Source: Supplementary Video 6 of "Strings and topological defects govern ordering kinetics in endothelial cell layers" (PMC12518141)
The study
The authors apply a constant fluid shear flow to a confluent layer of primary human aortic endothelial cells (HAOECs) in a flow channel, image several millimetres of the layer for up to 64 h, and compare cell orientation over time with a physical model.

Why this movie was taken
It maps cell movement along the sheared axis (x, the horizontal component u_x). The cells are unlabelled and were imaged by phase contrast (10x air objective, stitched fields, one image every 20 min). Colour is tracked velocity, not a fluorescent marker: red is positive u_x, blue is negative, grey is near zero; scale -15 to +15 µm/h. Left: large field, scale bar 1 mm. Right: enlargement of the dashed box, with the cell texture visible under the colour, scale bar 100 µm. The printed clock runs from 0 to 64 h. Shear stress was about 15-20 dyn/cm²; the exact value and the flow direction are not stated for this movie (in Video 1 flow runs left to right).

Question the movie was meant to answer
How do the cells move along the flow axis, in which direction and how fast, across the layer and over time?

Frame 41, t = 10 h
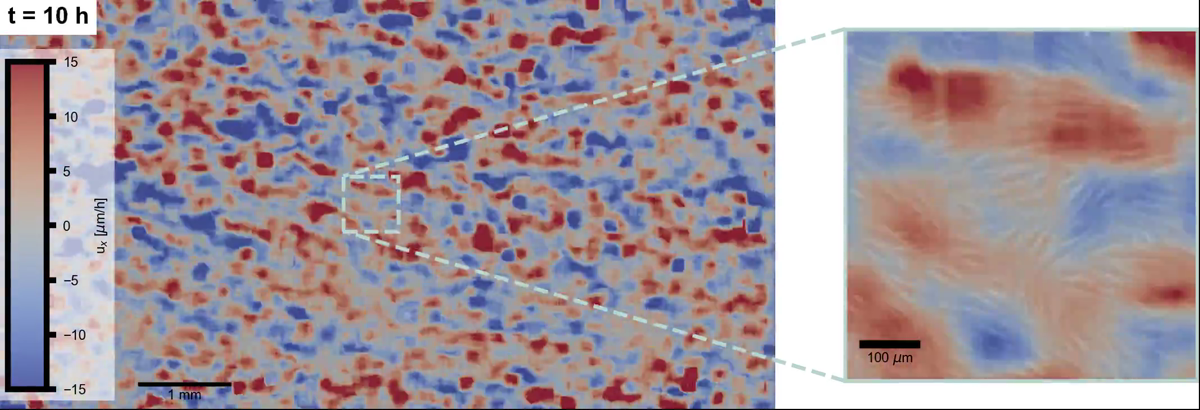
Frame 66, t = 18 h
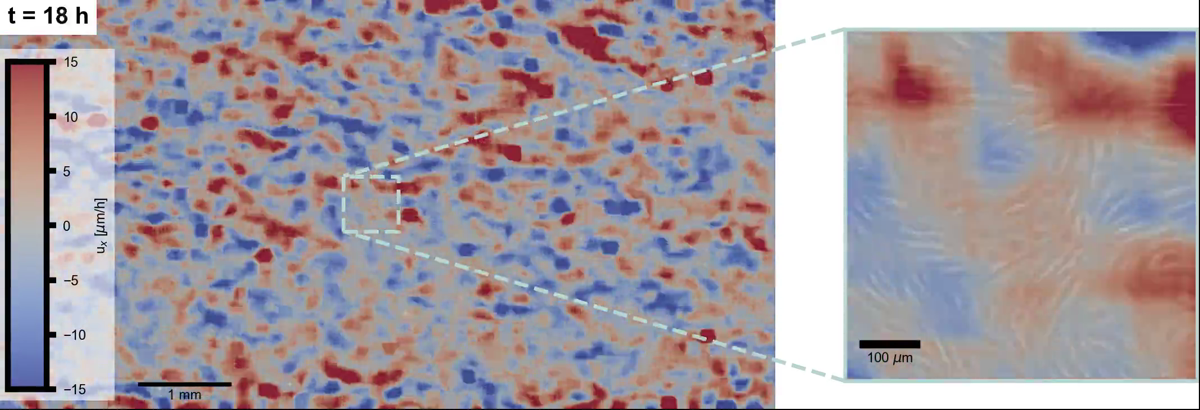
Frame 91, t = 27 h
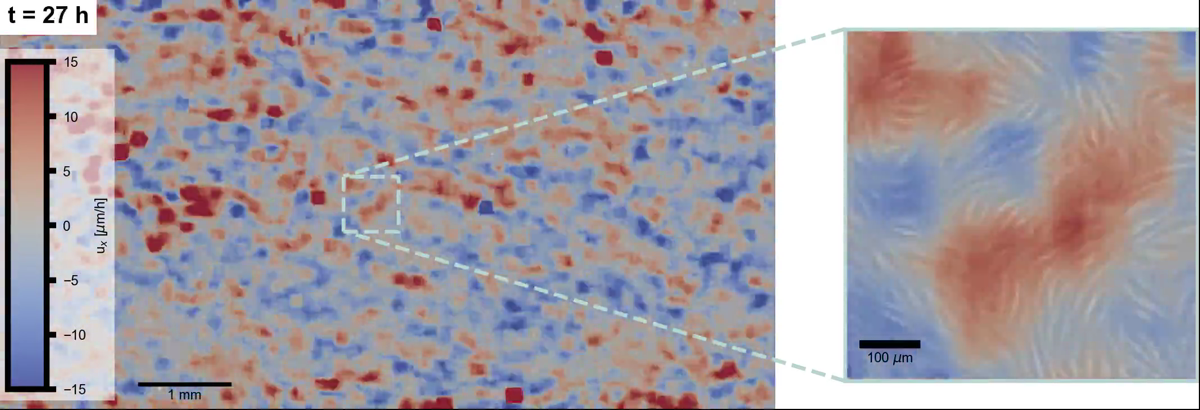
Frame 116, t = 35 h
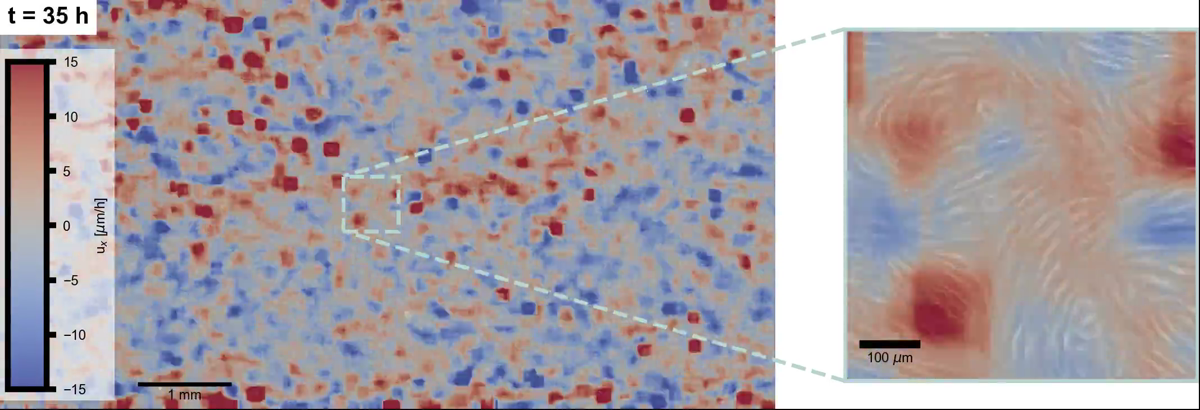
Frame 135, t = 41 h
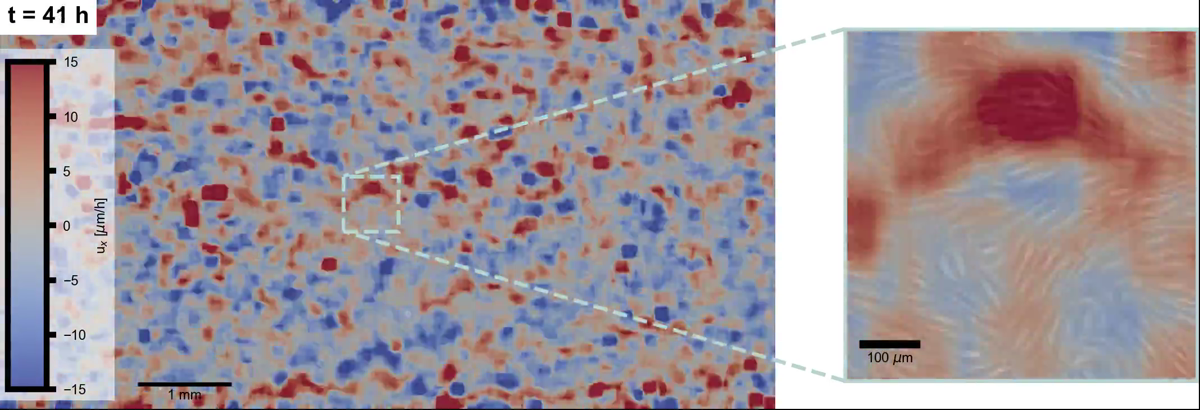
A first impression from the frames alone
Alignment and downstream drift are gained, lost and regained under a flow described as constant. Seen: cells in the enlargement lie mostly near the flow axis at 10-14 h, stand steeply or in many directions from 18 to 36 h, and return to the axis by 55-64 h. From the notes: companion tracking (Video 7) gives a parallel course for drift, about 6 µm/h near 10 h, near zero at 26-35 h and 4-5 µm/h late. Established: endothelial cells usually elongate and align progressively under steady laminar shear. Inference: the first alignment may be a fast, reversible response, and the second a slower one needing junction, fibre or matrix remodelling. Adaptation of shear sensing, a change in density, or an unrecorded change in pump or medium could also cause the lapse.

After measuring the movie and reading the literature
Vessel-lining cells align, slip, then realign
In one experiment, aortic lining cells under steady flow line up by about 7 hours, partly lose that order by about 26 hours and regain it by 64 hours, as the source paper reports, and their average downstream movement falls and returns over roughly the same hours, even in places where cells still lie along the flow.

Untested first: no pump log, fixed beads, static control or second velocity data set is available, so no cause is shown.

Aortic endothelial cells usually turn to lie along a steady flow. In this experiment they do so, partly undo it, and do it again. The observation is real. In the small enlargement, order falls from about 0.43 to below 0.1 between 8-16 and 24-32 h, then reaches 0.81. Over about 670 rods per hour in a 3.2 mm field the lapse is milder: 0.71 at 7 h, 0.52 at 26 h, 0.86 at the end.

This is the paper's own headline: ordering, disordering from about 10 to 29 h, final ordering, plotted in Fig. 1i, in 6 of 9 experiments. A single pump accident is therefore unlikely for order. The authors explain it as the layer's activity competing with the flow cue. Two facts sit awkwardly with that: velocity spread fell from 7.5 to 5.5 µm/h while defects rose, and the density plotted beside the cell-shape data lies in the paper's low class.

Drift is the lesser-known half, in 1 of 1 experiment. Video 6 has near-zero mean at all times. Video 7 maps the same pattern plus a uniform offset: about 8 µm/h at 9 h, below 1 at 27-30 h, about 6 late. Video 6 was probably mean-subtracted (inference). Tracking cell texture in the enlargement follows the same course but less completely: 20-min tracking falls from 6.5 to about 3 µm/h, not to zero. The longest-lived specks move far less than the summed offset of 267 µm, but only 1 of 5 is nearly still, so a stage or registration error in the mean is unlikely rather than excluded.

Misalignment does not explain the drift. Rods within 10 degrees of the flow show drift at 8-12 h, none at 26-32 h, and drift again late; the steepest rods, if anything, drift slightly more in the trough. This suggests a sheet-wide change in motility or response to flow, which is inference. The first reader's fast-then-slow response remains possible but untested.

All movies opened are one experiment. The paper shows the drift change only as three snapshots in Extended Data Fig. 8; Figs 3-4 and Extended Data Figs 3-7 and 9 were not viewed. Verdict: observation confirmed, main finding already published, with a small unquantified extra. Deciding test: mean drift against order in the other eight experiments, with fixed beads and logged pump pressure.

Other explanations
1. Time-varying response to shear, a fast then a slower phase (first reader). For: drift and velocity spread both fall and return, at matched orientation. Against: nothing separates a fast from a slow response; no molecular or step-shear test. About 30% as main cause of the order lapse.
2. Pump or medium change. For: change is uniform across quadrants. Against: gradual fall and rise with no step; 6 of 9 experiments lapse. About 5-8% for order, 15% for drift, which is known in 1 experiment only.
3. Density rise. The paper says about 10% over two days; its plot rises from about 440 to 515 per mm² by 64 h, near 17%. Under 5%.
4. Stage or registration error in Video 7's mean. For: a uniform offset is what this would give, Video 6 appears to have it removed, and speck tracks are mixed. Against: texture in Video 1 and Video 6 moves with a similar time course; the longest specks do not travel 267 µm. About 15-20% for drift; does not affect order.
5. Drift falls because cells point off-axis: counted against in a check.

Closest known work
Nearest: PMC12518141 (source, opened), same experiment; reports, plots and explains the order lapse. Left as new: only a number for mean drift over time and its comparison at matched orientation, in 1 experiment. PMC13731646 (opened, passages): microvascular layers slow two-fold, stably over 20 h, and move against an impinging jet; at constant shear of 10 and 40 dyn/cm² no change of direction or speed; other cell types, no lapse and recovery. PMC3164210 (opened, passages): biphasic JNK2 and integrin activation under constant shear (0.5 h and 6 h, baseline by 24 h), JNK2 promotes alignment; a biphasic signal, not a lapse of order or drift. PMC7105450 and PMC3798183 (not opened; abstract openings): directed motion along flow in a model; polarity against flow.

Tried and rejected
Mean u_x of Video 6 as a drift measure: near zero throughout, mean apparently subtracted (a check with 21, 33). Drift as a consequence of orientation: counted against by matched-angle comparison, with exceptions among steep rods. First speck search picked up the dashed overlay line and was repeated with it masked. Speck test as proof against stage drift: downgraded, only 1 of 5 long tracks is nearly still. Whole-field phase correlation of Video 1: output cut off, not used. Whole-field order from Video 1 at 10.8 µm/px: shows the dip (0.51 at 9 h, 0.14 at 30 h) but recovers only to 0.45, below its early peak, unlike the rods; too coarse for thin cells, so the rods were preferred. Video 4 as a replicate: same experiment. Lag between order and drift: correlation too flat.

